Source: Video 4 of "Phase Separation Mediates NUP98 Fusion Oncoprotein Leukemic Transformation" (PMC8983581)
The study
In some childhood leukaemias, the disordered N-terminal part of the nucleoporin NUP98, rich in phenylalanine-glycine (FG) motifs, is joined to part of another protein, such as the DNA-binding HOXA9 region. The authors express tagged versions and mutants in cultured cells and study how they distribute and behave.

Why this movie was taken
It examines the NUP98 part alone (G-NUP98-N), with the HOXA9 region deleted, so the construct has no DNA-binding homeodomain. Live HEK293T cells (human), transiently transfected, were imaged by spinning disk confocal microscopy at 37°C. Green is monomeric EGFP fused to NUP98-N; brighter green means more tagged protein. No DNA or cell outline marker is shown, so nuclear and cell borders are not labelled. Single panel; one frame every 5 min, 15 frames, clock in hh:mm (00:00 to 01:10). The length of the white scale bar is not stated, nor whether frames are single planes or projections.

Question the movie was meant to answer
How do the green bodies behave over about an hour, in position, number, size and shape, and in relation to their neighbours?

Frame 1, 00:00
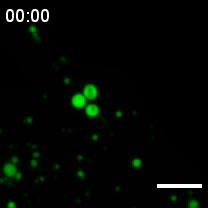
NUP98-N has already partitioned into dense bodies at the start. Only a very faint haze surrounds them, ending at an edge well beyond them, so a small pool probably remains in solution, though this display setting cannot show how much. NUP98 normally works at the nuclear pore, where its disordered FG repeats help form the selective barrier through many weak, reversible contacts with one another and with transport receptors. In other work, purified Nup98 FG domains condense on their own into particles that behave as gel-like solids (PMC4283134). In the leukaemia fusion, a homeodomain adds DNA binding, which could tether and scatter such condensates along chromatin; a fusion unable to bind DNA forms fewer, larger puncta (PMC9580871). Here that anchor is missing, so the movie tests what FG cohesion does alone: whether bodies drift, meet, fuse and round up, or stay separate.

Three large bodies sit together, the middle one touching or nearly touching the other two, while many smaller, dimmer ones are scattered around them and another large body has small neighbours beside it. Their mostly round outlines suggest surface tension shaped them, as expected of liquid-like condensates, though a still frame cannot show whether they remain fluid. The slightly paler interiors of two of them may reflect uneven packing or limited probe signal. Without a nuclear marker, I cannot say which bodies are nuclear or share a cell; the dim ones may be small or out of focus.

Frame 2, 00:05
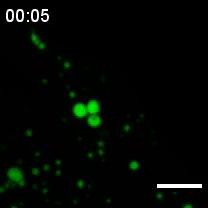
NUP98-N bodies are moving through the cell and pressing against one another, but the three large ones have not fused in these five minutes. All three shifted the same way, and the upper one moved farther, closing its gap to the lower one, so it now sits between the other two. It is slightly elongated and the lower one looks flattened where they meet, which suggests soft bodies in contact, though overlap in depth could look similar. Persistent borders suggest coalescence is slower than contact, perhaps because dense FG contacts make the material viscous or its surface resists merging.

The large body in the other cluster has grown broader and less round, and its upper small neighbour is no longer distinct. Absorption would fit, but so would a change of focus.

Bodies elsewhere moved by different amounts and directions, so stage drift alone cannot explain this; cell movement or cytoplasmic flow probably contributes. The small bodies rearranged too much to track reliably.

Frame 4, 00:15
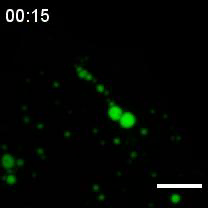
NUP98-N condensates are fluid enough to coalesce: the two large bodies pressed together at 00:05 have become one. By 00:10 a single, slightly oval body stood in their place, and by 00:15 it had rounded up, as surface tension would drive. Its diameter roughly fits their pooled volume, which favours fusion over one body leaving focus. This settles the earlier overlap question and limits any gel-like resistance, since merging and rounding took ten minutes at most. FG contacts therefore probably exchange freely enough to let the protein flow, without needing DNA binding.

The third large body still keeps a border with the fused one, so contact does not guarantee quick merging; film drainage between them, or a depth offset, could delay it.

Smaller bodies have drawn closer to this pair in a beaded line, and one now abuts the third body. They may be confined in a narrow strip of cytoplasm or carried by flow. Most remain distinct beads.

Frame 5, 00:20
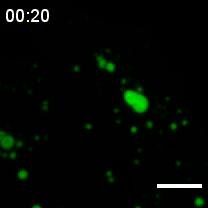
The third large NUP98-N body is now coalescing with the previously fused one, caught partway. At 00:15 a border separated two spheres; now they share one continuous, elongated outline with only a shallow waist on one flank. The connecting neck has widened almost to the bodies' own width, as expected when surface tension pulls material into the junction. Their earlier border therefore reflected delayed merging rather than incompatible contents. The wait for a neck to open was apparently longer than its expansion, perhaps because a thin layer of cytoplasm or nucleoplasm had to drain first.

The incomplete rounding suggests a viscous liquid, though without the exact moment of fusion its relaxation time cannot be measured.

Most condensates shifted the same general way, so cell or stage movement probably dominates. Unequal displacements still imply local motion. The nearby small beads remain clustered but only partly resolved, and whether the one abutting the third body was absorbed is unclear.

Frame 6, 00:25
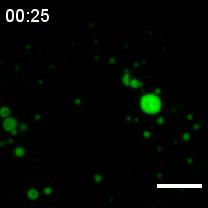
NUP98-N has finished pooling the three original large bodies into one: the waisted, elongated body of 00:20 has relaxed to a nearly round droplet. Surface tension is probably pulling the protein toward minimal area while FG contacts break and re-form. The droplet's width is close to that expected if the elongated body kept its volume, supporting rounding rather than material loss or defocus. This late relaxation took five minutes at most, so the condensate behaves as a liquid here despite lacking DNA binding.

Smaller droplets remain distinct: one still abuts the large droplet, and the beaded group has moved closer without fusing. A thin intervening layer, or separation in depth, could keep touching bodies apart.

The distant cluster moved almost at right angles to the fused droplet, arguing against uniform stage drift; separate cells moving, or rotation of a shared compartment, could explain it. Its largest body and upper neighbour are now distinct spheres, so they have not coalesced. That neighbour and an outlying round body are about a tenth dimmer at the centre than nearer the rim, the reverse of a solid ball in focus, so their interiors may hold less NUP98-N.

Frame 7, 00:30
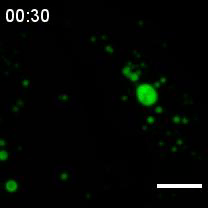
The cell material around the condensates is parting: a dark gap now runs between the faint haze around the large NUP98-N droplet and that around the distant cluster, which were continuous at 00:25. They are probably two cells, or two lobes of one, pulling apart, which would explain why their contents moved in different directions.

The large droplet has not fused visibly with another body, but it is no longer quite round: it is now about a fifth longer than wide, lying roughly parallel to the bead chain and the edge of the gap. A liquid interface should stay spherical unless something disturbs it, so the surroundings may be squeezing or shearing it. It may instead have just taken up a small droplet, though its outline has not grown. A tilt or a change of focal plane could also contribute.

The neighbouring droplets are being gathered inward. The two brightest beads of the nearby group are now bridged by signal into a curved chain, which could be early coalescence or unresolved contact, and their gap to the large droplet has narrowed. A bead below has also come closer, while the adjoining one on the other flank stays separate and now has a second bead beside it.

The distant cluster's largest body is no longer visible, probably carried out of the field as remaining bodies moved that way, so its loss says nothing about fusion.

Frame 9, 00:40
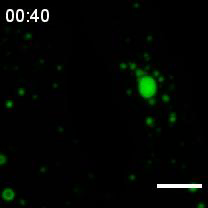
The large NUP98-N droplet is probably being held out of round by its surroundings. It has become a clearer oval over these ten minutes, about a quarter longer than wide, mainly by narrowing, whereas after fusion it rounded within five. Its long axis has also turned by about 30 degrees, in the same sense as the edge of its compartment and the line of beads. A single uptake of a small droplet should have relaxed by now, so squeezing or flow within a reshaping cell fits better than the fusion I considered at 00:30. Its outline has not grown, so there is no sign of substantial uptake, though tilt or thickness in depth could alter the shape. The droplet is not pressed against the visible edge of the haze, so the force, if real, probably comes from material inside the compartment.

The nearby beads packed against the droplet by 00:35, then spread into separate beads, one still touching it. This corrects the bridge seen at 00:30: it was at least partly unresolved, reversible contact. Loss of some beads to fusion or focus remains possible.

In the distant cluster, what is probably the same round body as at 00:30 shows a deeper contrast between a bright shell and a dimmer core, which is about a quarter below the rim. Other bodies there were already paler inside at 00:25, so this is not a new kind of body. NUP98-N may be excluded from a vacuole-like or differently composed interior, though a focus change could exaggerate this.

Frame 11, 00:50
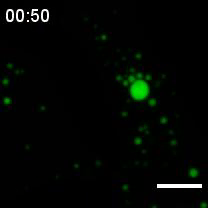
The large NUP98-N droplet is recovering its round shape: it shortened and widened mostly by 00:45 and changed little after that, so it is now only about a tenth longer than wide. Its change in width and length is compatible with roughly constant volume, so surface tension probably reshaped the same material as an outside constraint eased. This supports the squeezing or flow proposed at 00:40 and shows that the condensate remains deformable, although tilt could mimic part of the change.

The small beads on its upper flank now crowd its edge without visibly merging. Two that nearly joined at 00:45 are separate again, so proximity is still reversible and may reflect a thin intervening layer or separation in depth. A bead touching the opposite side at 00:45 is no longer in that place; absorption is possible, but no neck was seen, and a bead now standing just off the neighbouring flank may be the same one, or this one may have left focus.

The shelled body has passed out of the field, leaving its dim core unresolved.

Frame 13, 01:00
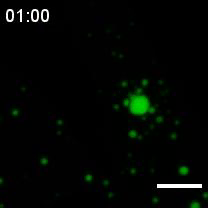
The large NUP98-N droplet has finished relaxing: the slight oval of 00:50 is now about as wide as it is long. Its squared edges are probably image compression. It has not clearly grown, so nothing shows that it took up the beads packed against it.

Those beads instead appear to be sliding around its surface. The crowd on its upper flank bunched at 00:55, then spread, leaving beads against the left flank and one apart on top. The neighbour on the opposite side closed its gap by 00:55 and still abuts the droplet as a distinct bead. One dim bead blurs into the upper edge, which could be early coalescence or defocus. Small droplets may resist merging because a thin layer separates them, or lie at another depth.

The droplet and the beads beyond it are converging: it advanced while several shifted toward it, narrowing their gaps in both steps. Opposing motions rule out stage drift alone and suggest flow or a compartment changing shape.

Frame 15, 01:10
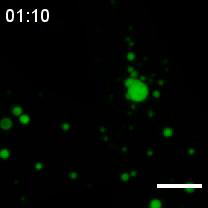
Small beads are packing more closely onto one flank of the large NUP98-N droplet, and some may be starting to coalesce. By 01:05 they had drawn together into a lobe clearly dimmer than the droplet; by 01:10 the lobe is a shoulder, joined by brighter signal but still set off by notches and a faint dip. The droplet itself has dimmed, which softens the border, and overlap in depth could look similar, so fusion is not established before the movie ends. The bead abutting the opposite side had lost contact by 01:05, and the bright one below is no longer identifiable by 01:10; absorption, movement or defocus could explain either.

The compartment's contents keep rearranging: beads above have lined into a chain, while what is probably the same outlying droplet closed about a third of its distance to the large one. The dark gap between the two regions of haze has narrowed as other bodies come in on its far side.

In that entering cluster, one dim body looks faintly rimmed, but its interior is nearly as bright as its edge, so it is weaker evidence for a hollow or differently composed core than the body of 00:40.

Over the hour, NUP98-N without its homeodomain made mobile, deformable bodies. The large ones fused and rounded, while many small ones stayed separate despite contact.

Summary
NUP98-N condenses into dense bodies, leaving only a faint haze around them. Its FG repeats probably supply the cohesion through weak, reversible contacts, and surface tension then shapes the bodies. At 00:00 three large bodies lay close together. Two pressed together at 00:05 and were one by 00:10, rounding by 00:15. The third kept a border at 00:15, shared a waisted outline with the fused body at 00:20, and had merged into one nearly round droplet by 00:25. Its size roughly fits the pooled volume of the three. From 00:30 to 00:40 the droplet was oval, up to about a quarter longer than wide, and its long axis turned with the line of beads and the edge of the haze; it had recovered most of its roundness by 00:45 and was round by 01:00. Small bodies gathered around it, touched and separated, mostly staying distinct. At 01:10 some formed a shoulder on it, possibly early coalescence, though a faint seam remained and overlap in depth could look similar. By 00:30 a dark gap had opened between the haze around the droplet and that around the distant cluster, so these are probably two cells, or two lobes of one, whose own movement carries their bodies in different directions.

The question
The bodies drift, meet and sometimes fuse. Three large ones became one (00:00, 00:05 to 00:25), which stayed roughly spherical except while oval at 00:30 to 00:40, and recovered. Contact often did not lead to fusion: small bodies crowded the large droplet and stayed separate (00:50 to 01:00), with a possible merger at 01:10. The movie answers clearly for the large bodies, which behave as liquids without the homeodomain, unlike the gel-like solids that purified Nup98 FG domains formed in other work (PMC4283134). It answers only partly for the small ones, because five-minute intervals, unknown focal depth and bodies leaving the field prevent tracking or a reliable total count. The haze suggests cell outlines, but without markers the nuclear or cytoplasmic location is unknown. The full fusion is not in this movie. In a companion movie it forms many small puncta packed in rounded, probably nuclear, compartments, and elsewhere a fusion unable to bind DNA forms fewer, larger puncta (PMC9580871), so these few large bodies fit a scattering role for DNA binding but do not prove it.

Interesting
1. Small bodies linger beside the large droplet without merging. A surface coat, a trapped fluid layer or a different composition could delay fusion. I am moderately confident of the lingering but not of contact, given possible depth offsets. Fast three-dimensional imaging, with FRAP comparing small and large bodies, would test this.

2. Some bodies in the distant cluster are dimmer at the core than at the rim, weakly at 00:25 and most clearly at 00:40. NUP98-N may be excluded from a vacuole or a second phase, or may coat another structure. Confidence is low to moderate here, since focus could exaggerate it, but a companion movie of what is presumably the DNA-binding mutant shows sharper shells, two of which fuse into one larger shelled body within about 20 seconds. Hollow bodies may therefore be a general state of NUP98-N constructs, and still fluid. Z-stacks, correlative electron microscopy and membrane, RNA or transport-receptor markers would help.

3. The fused droplet stayed oval for about ten minutes, although it had rounded within five after fusion, then recovered. Its long axis turned by about 30 degrees in that time, in step with the beads and the haze edge, while the cells appeared to pull apart. This suggests a sustained force within a reshaping cell, perhaps from the cytoskeleton, rather than direct pressure from the outer edge, which it did not visibly touch. I am moderately confident in the shape change, less so in the cause, because tilt could contribute. Nuclear and membrane markers with acute actin or microtubule disruption would test it.

